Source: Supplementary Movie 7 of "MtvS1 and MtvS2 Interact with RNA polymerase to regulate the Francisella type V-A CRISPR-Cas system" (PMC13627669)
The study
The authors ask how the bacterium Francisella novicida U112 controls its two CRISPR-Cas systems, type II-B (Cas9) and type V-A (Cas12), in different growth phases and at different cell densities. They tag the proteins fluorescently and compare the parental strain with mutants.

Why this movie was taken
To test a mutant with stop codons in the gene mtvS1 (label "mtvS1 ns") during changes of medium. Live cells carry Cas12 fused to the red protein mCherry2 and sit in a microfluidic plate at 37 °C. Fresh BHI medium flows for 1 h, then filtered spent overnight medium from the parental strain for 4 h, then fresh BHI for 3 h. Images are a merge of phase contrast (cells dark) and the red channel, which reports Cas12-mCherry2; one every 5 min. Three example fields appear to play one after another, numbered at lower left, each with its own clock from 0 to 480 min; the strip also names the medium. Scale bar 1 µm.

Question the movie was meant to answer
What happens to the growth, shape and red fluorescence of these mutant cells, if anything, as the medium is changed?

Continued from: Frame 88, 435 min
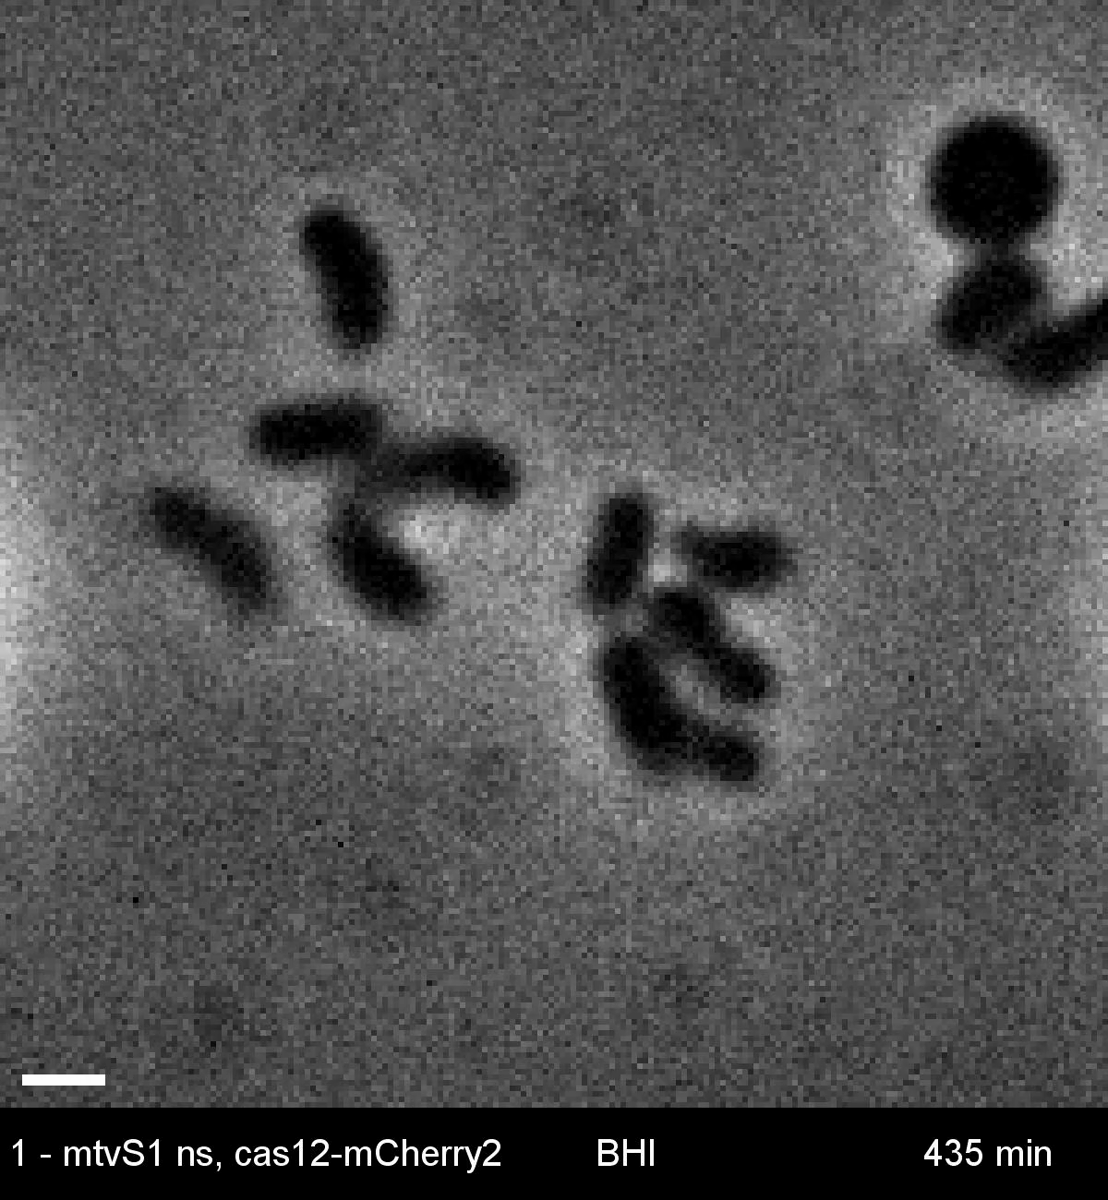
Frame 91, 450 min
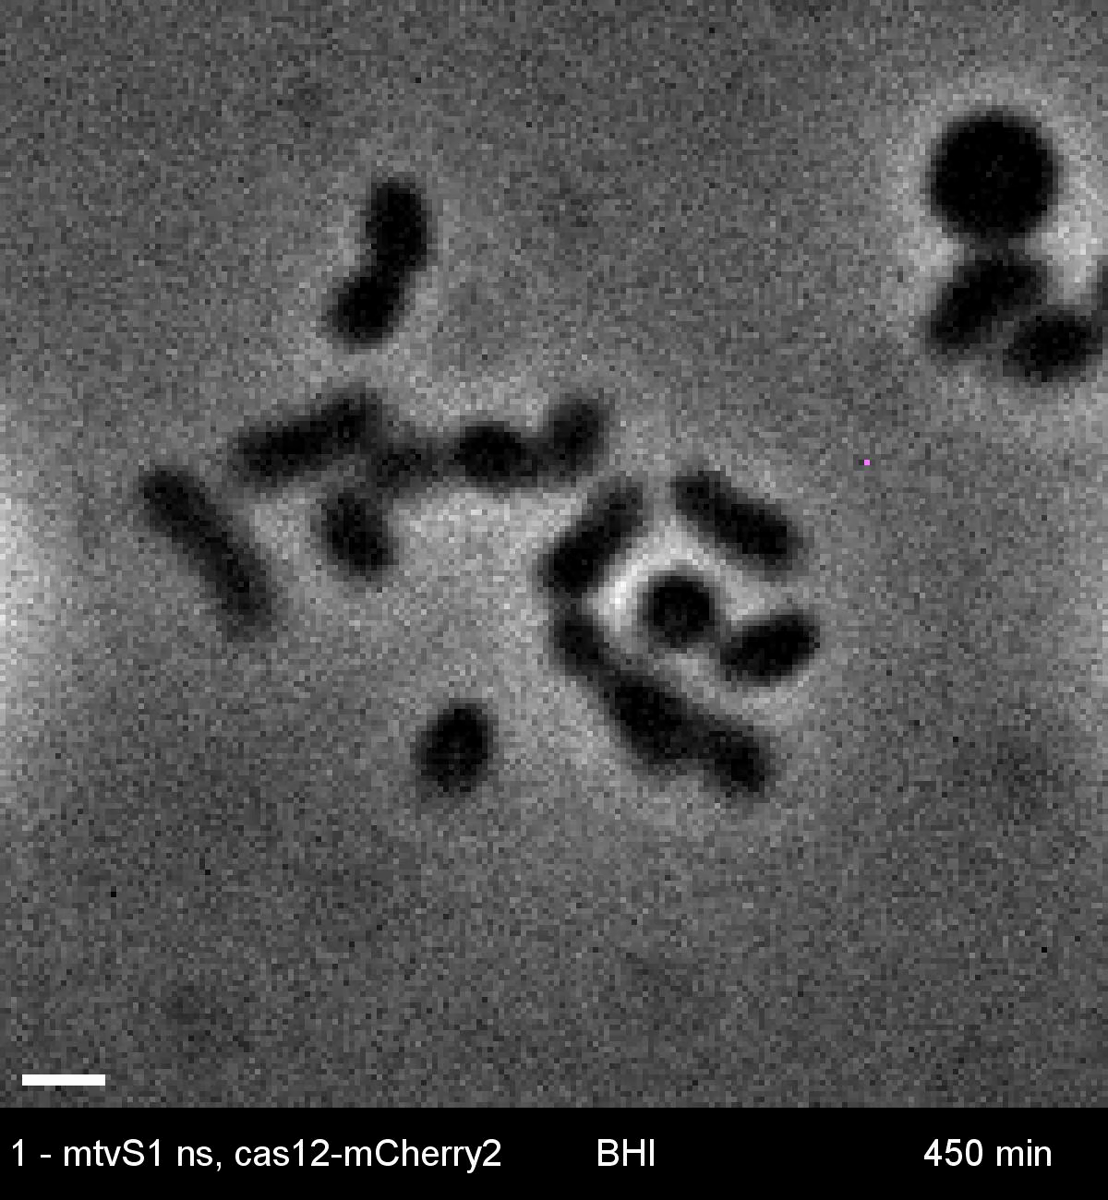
The recovering mutant cells have entered near-regular rod growth and division about 150 min after fresh BHI returned. The free rod above the left group lengthens from about 1.7 to 2 µm, then bends at a new waist by 450 min. In the right group, the waisted pair resolves by 445 min into a short rod and a round body about 0.9 µm wide, which could be a rod seen end-on. The large body unfolds into a three-lobed chain still joined at its necks.

In the left group, a linked rod shortens abruptly after 445 min, while a free oval cell and an extra body at the group's far end appear. That is too fast for growth, so one is probably its released daughter; the other may have tilted into view or drifted in.

The round sister stays 1.5 µm wide and undivided. Cas12-mCherry2 remains undetectable; the lone bright pixel lies outside the cells.

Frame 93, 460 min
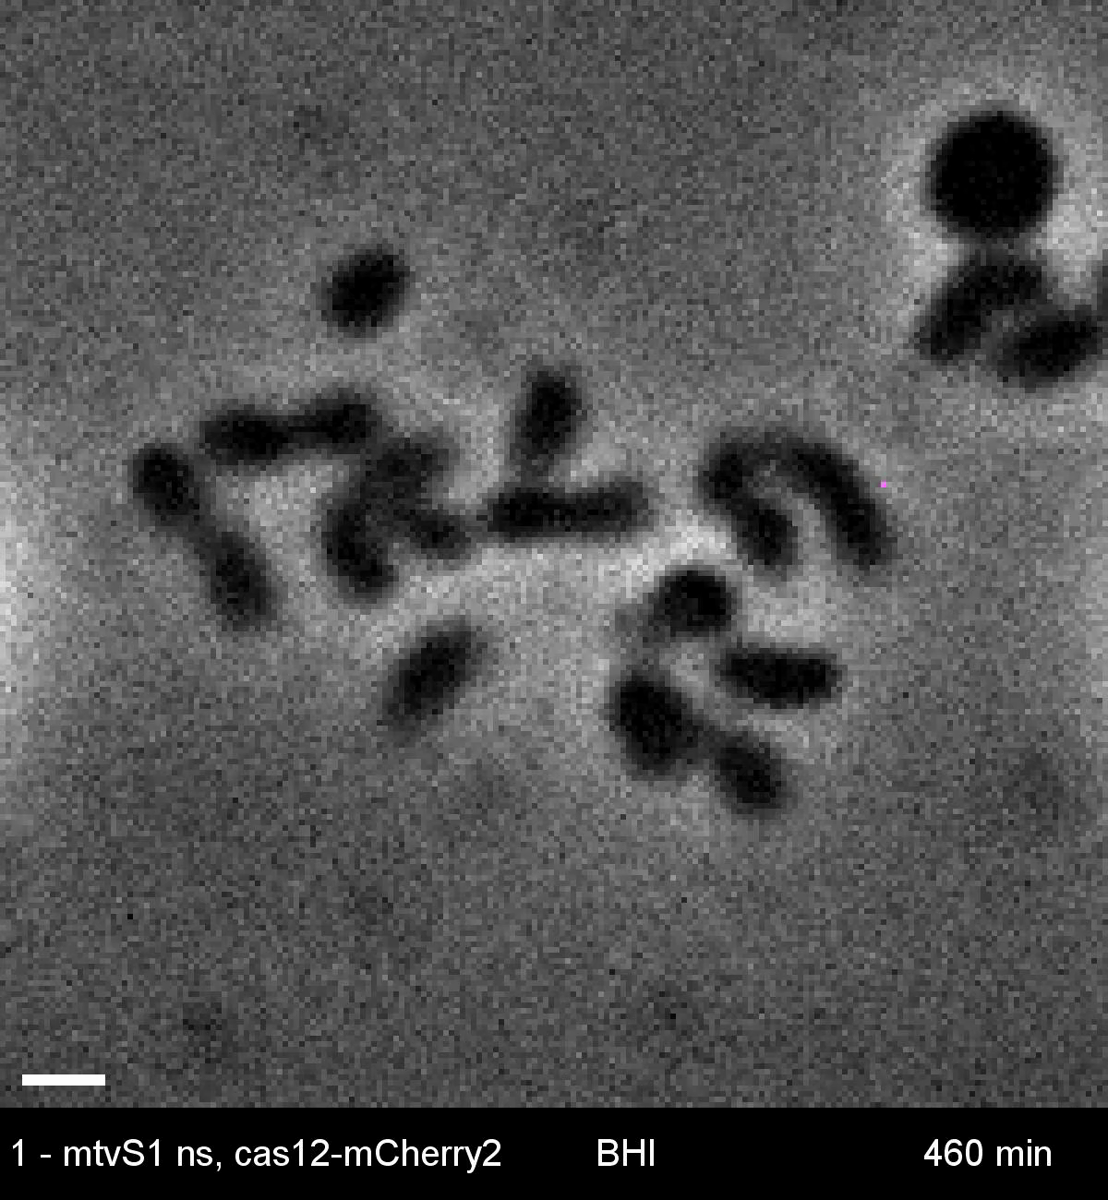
Division and cell separation now run together: as necks tighten, linked mutant cells become freer to swing apart. At the left group's outer edge, one long rod thins at mid-cell until two lobes share a narrow bridge by 460 min, while the rod above it gains a clear waist. The bent, waisted rod above this group is replaced by one oval cell by 455 min. It has probably divided, but its second daughter cannot be traced.

In the right group, one rod appears to break away after 455 min and swing toward the left group, and the chain loses an end lobe, leaving two linked cells. An extra rod appearing there by 455 min is too large to be newborn, so it probably moved or tilted into view. The lower free cell's jump from about 1.2 to 1.7 µm also suggests tilting.

The round sister remains about 1.5 µm wide and undivided. Cas12-mCherry2 stays undetectable in all cells.

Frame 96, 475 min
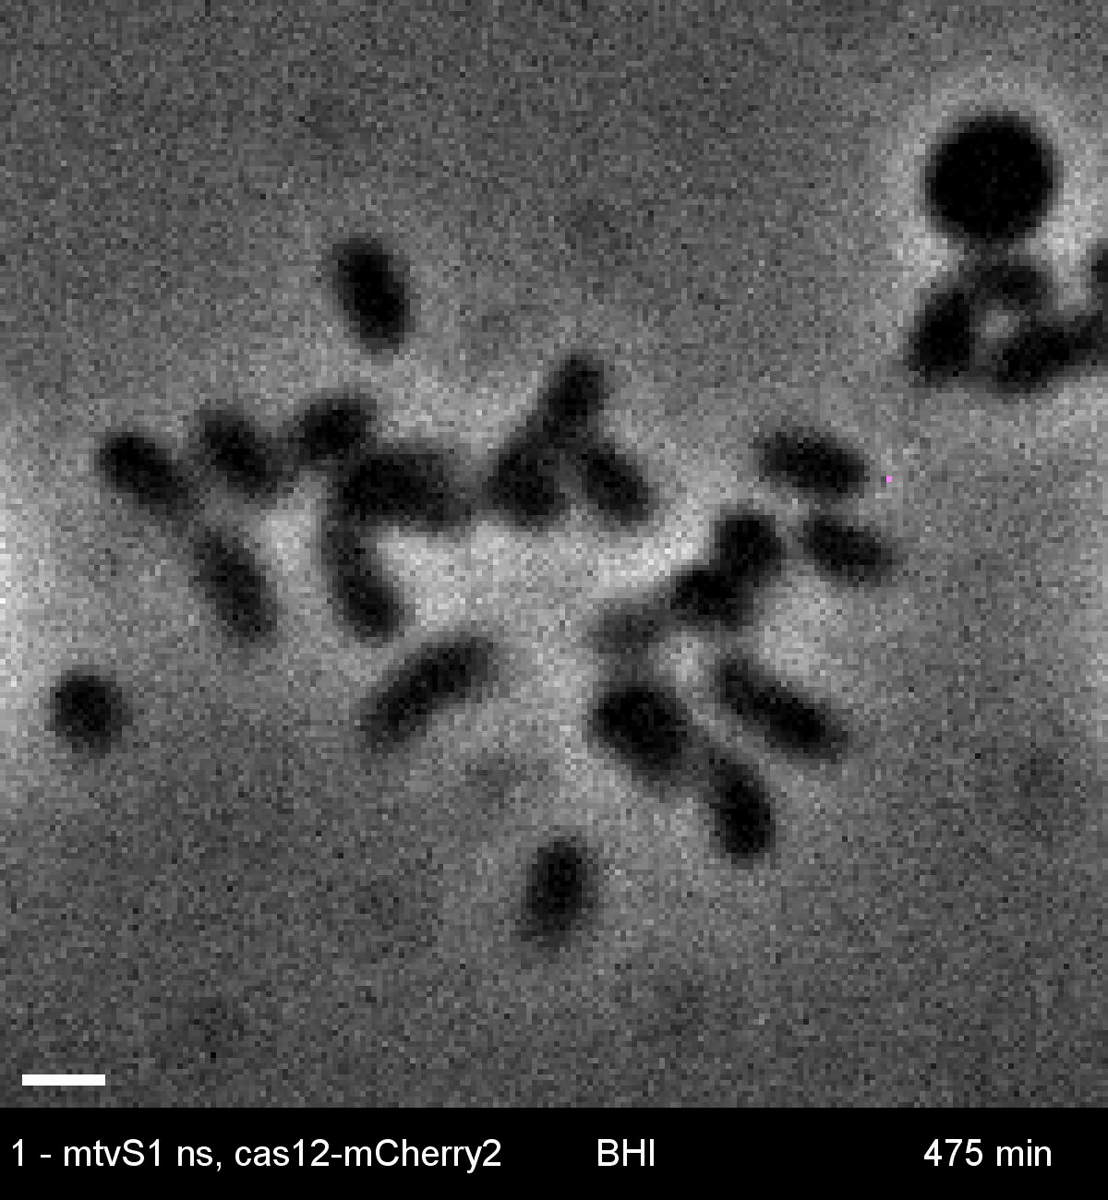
The mutant cells keep completing divisions about 175 min after fresh BHI returned, and each new pair quickly hinges apart at its shared pole. At the left group's outer edge, the bridged rod has opened into two cells by 465 min, and the rod above it that had gained a waist is also two cells, which then tilt in opposite directions; one comes to lie alongside the outermost cell. The central rod is pinched at 465 min, two short cells by 470 min and a V by 475 min, as expected if the last wall link splits on one side first. The long right-hand rod also becomes two by 470 min. Between divisions, the free lower rod lengthens from about 1.5 to 1.8 µm without widening, so sidewall growth is well directed.

Extra cells appear below the groups at 465 min and at the far left at 475 min. They may be released daughters or have drifted in, so counts here cannot give a division rate.

The round sister is still about 1.4–1.5 µm wide and undivided, while the bent rod beside it separates. Cas12-mCherry2 remains undetectable in all cells, new daughters included.

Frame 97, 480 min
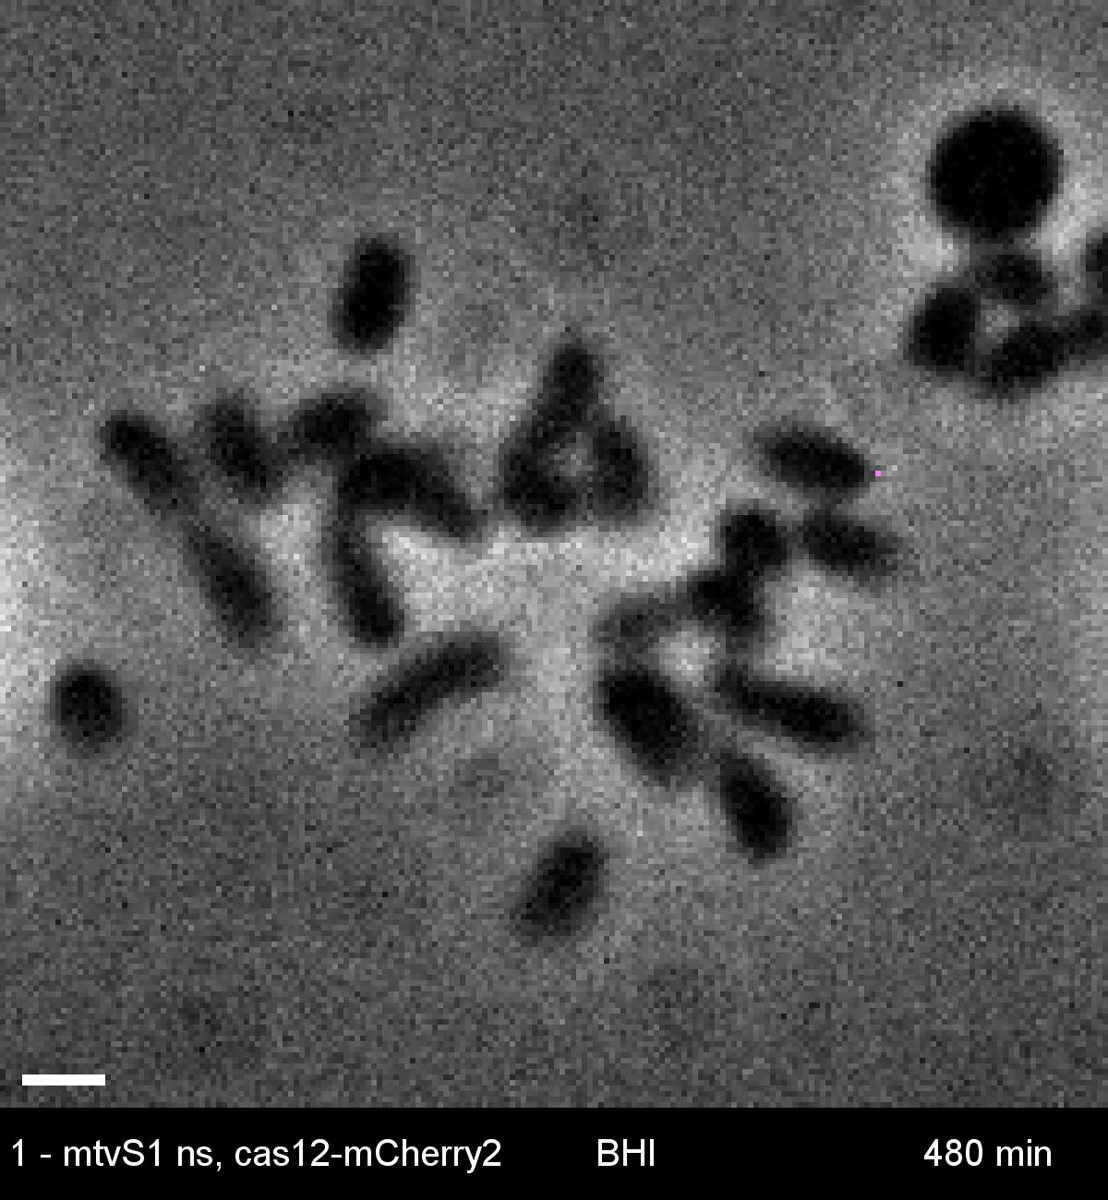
The mutant cells are still recovering as this field ends, 180 min after fresh BHI returned, but these five minutes mostly rearrange cells that have already divided. The two daughters of the outermost left rod straighten into an end-to-end line, and the free rod above that group turns without lengthening, so these cells pivot on loose contacts. The V of sisters closes into a triangle with the rod above it. A thick body in the left group now looks like a narrower bent rod, more likely tilting or unfolding than growth at this speed.

The round sister remains about 1.4–1.5 µm wide and undivided; it stopped enlarging at about 440 min, so recovery is viable but uneven. Across this field, spent medium stopped division and rod maintenance, and fresh BHI restored both in most lineages.

Cas12-mCherry2 never rose detectably in the cells. In the parental strain's movie under the same regime the signal does rise in some arrested cells, which supports a need for *mtvS1* in raising Cas12.

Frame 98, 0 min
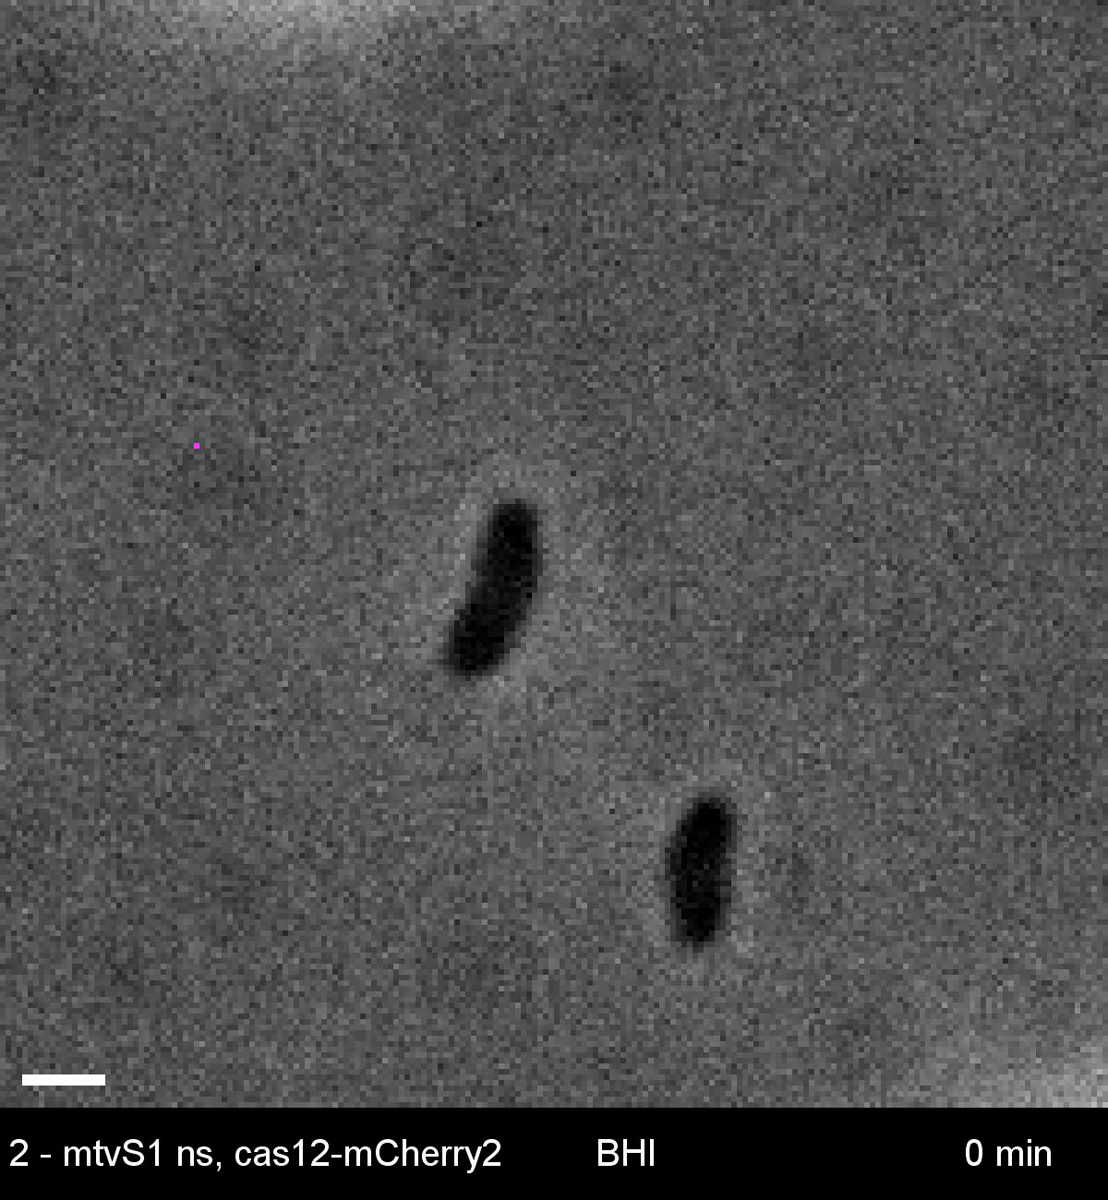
The movie now starts over with a second field of the same *mtvS1* mutant, so these are different cells at the start of fresh BHI, and nothing here has reverted from the earlier crowd. This field is an independent test of whether the arrest, rounding and uneven recovery recur.

Two well-separated, dense rods are present, with smooth outlines and rounded poles. One is about 1.8 µm long; the other is about 2.2 µm and gently bent. Both are roughly 0.7 µm wide, similar to many of the rods regained after recovery in the first field, which supports a return to near-normal width there. The longer cell is probably nearer division, as the bent rod in the first field proved to be, but no clear furrow shows and one frame cannot reveal growth.

Neither cell has detectable Cas12-mCherry2; the lone bright pixel lies outside both. The starting level is therefore low in this field too, leaving room to see any later rise.

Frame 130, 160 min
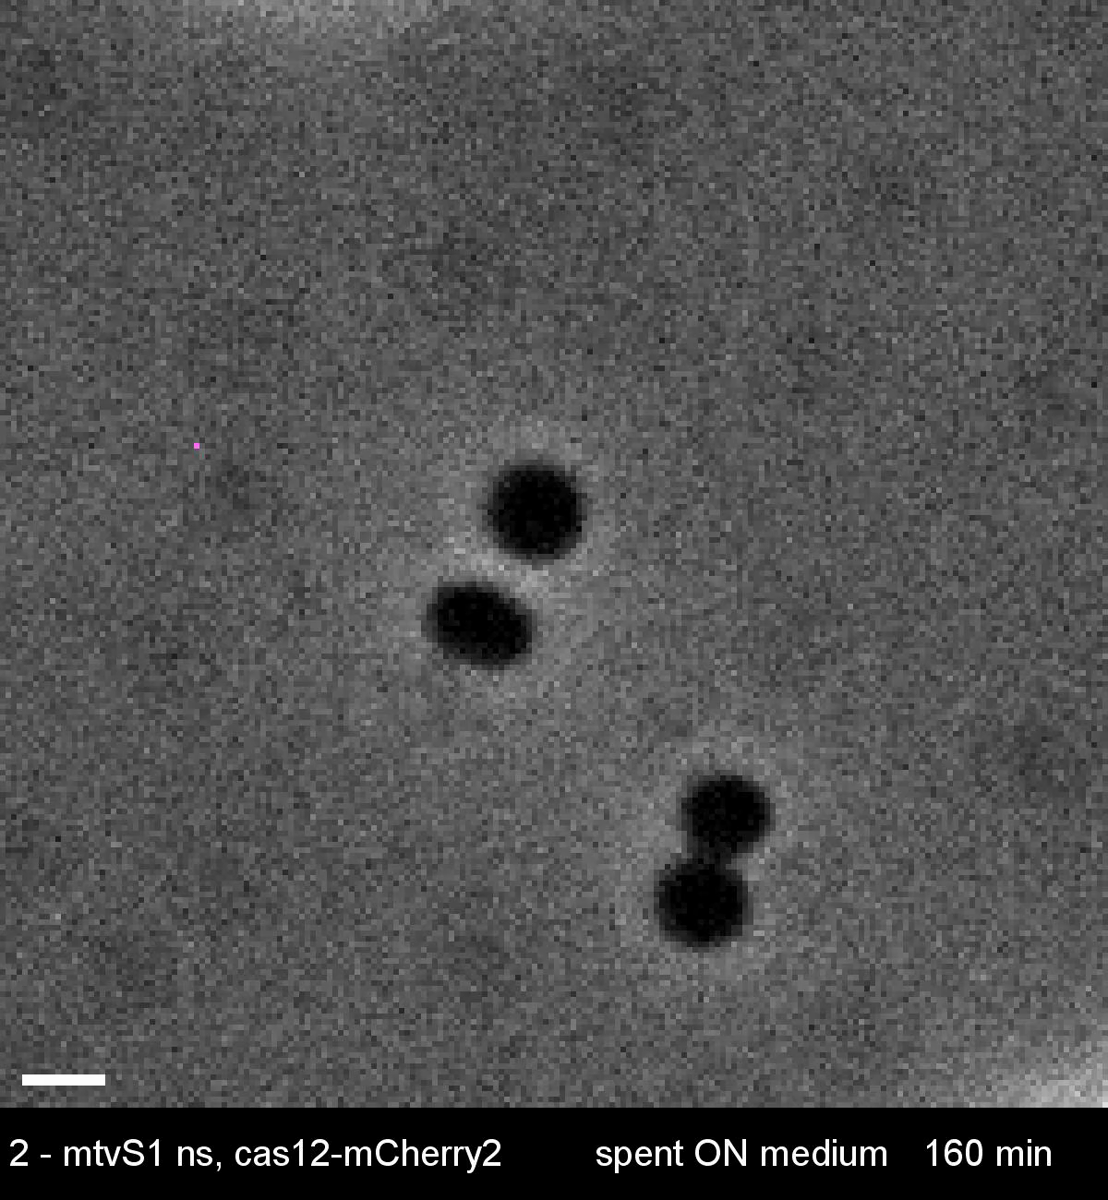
The second field repeats the mutant's response: growth and division in fresh BHI, then arrest and loss of rod form in spent medium. The longer rod reaches about 2.6 µm by 25 min, the other lengthens and bends, and by 45–55 min each is a V-shaped pair of rods, about 1.5 µm long in the upper pair.

All four are still rods at 60 min, but by 65 min, one frame later, they have shortened and widened. One is nearly a sphere about 1.15 µm across, its sister is an oval of about 1.4 by 0.9 µm, and the lower pair are near-spheres of about 1.1 µm. Apart from final rounding they then change little through 160 min. The upper cells keep nearly the same outline area as the rods they came from, so the wall they already had has probably been released from rod shape and inflated with only modest swelling; five minutes is too short for growth to remodel it. The lower pair still touch but keep their deep cleft, so this late division did not reverse as the earlier waist did.

Cas12-mCherry2 stays undetectable after 100 min in spent medium, although the cells remain dense and unlysed.

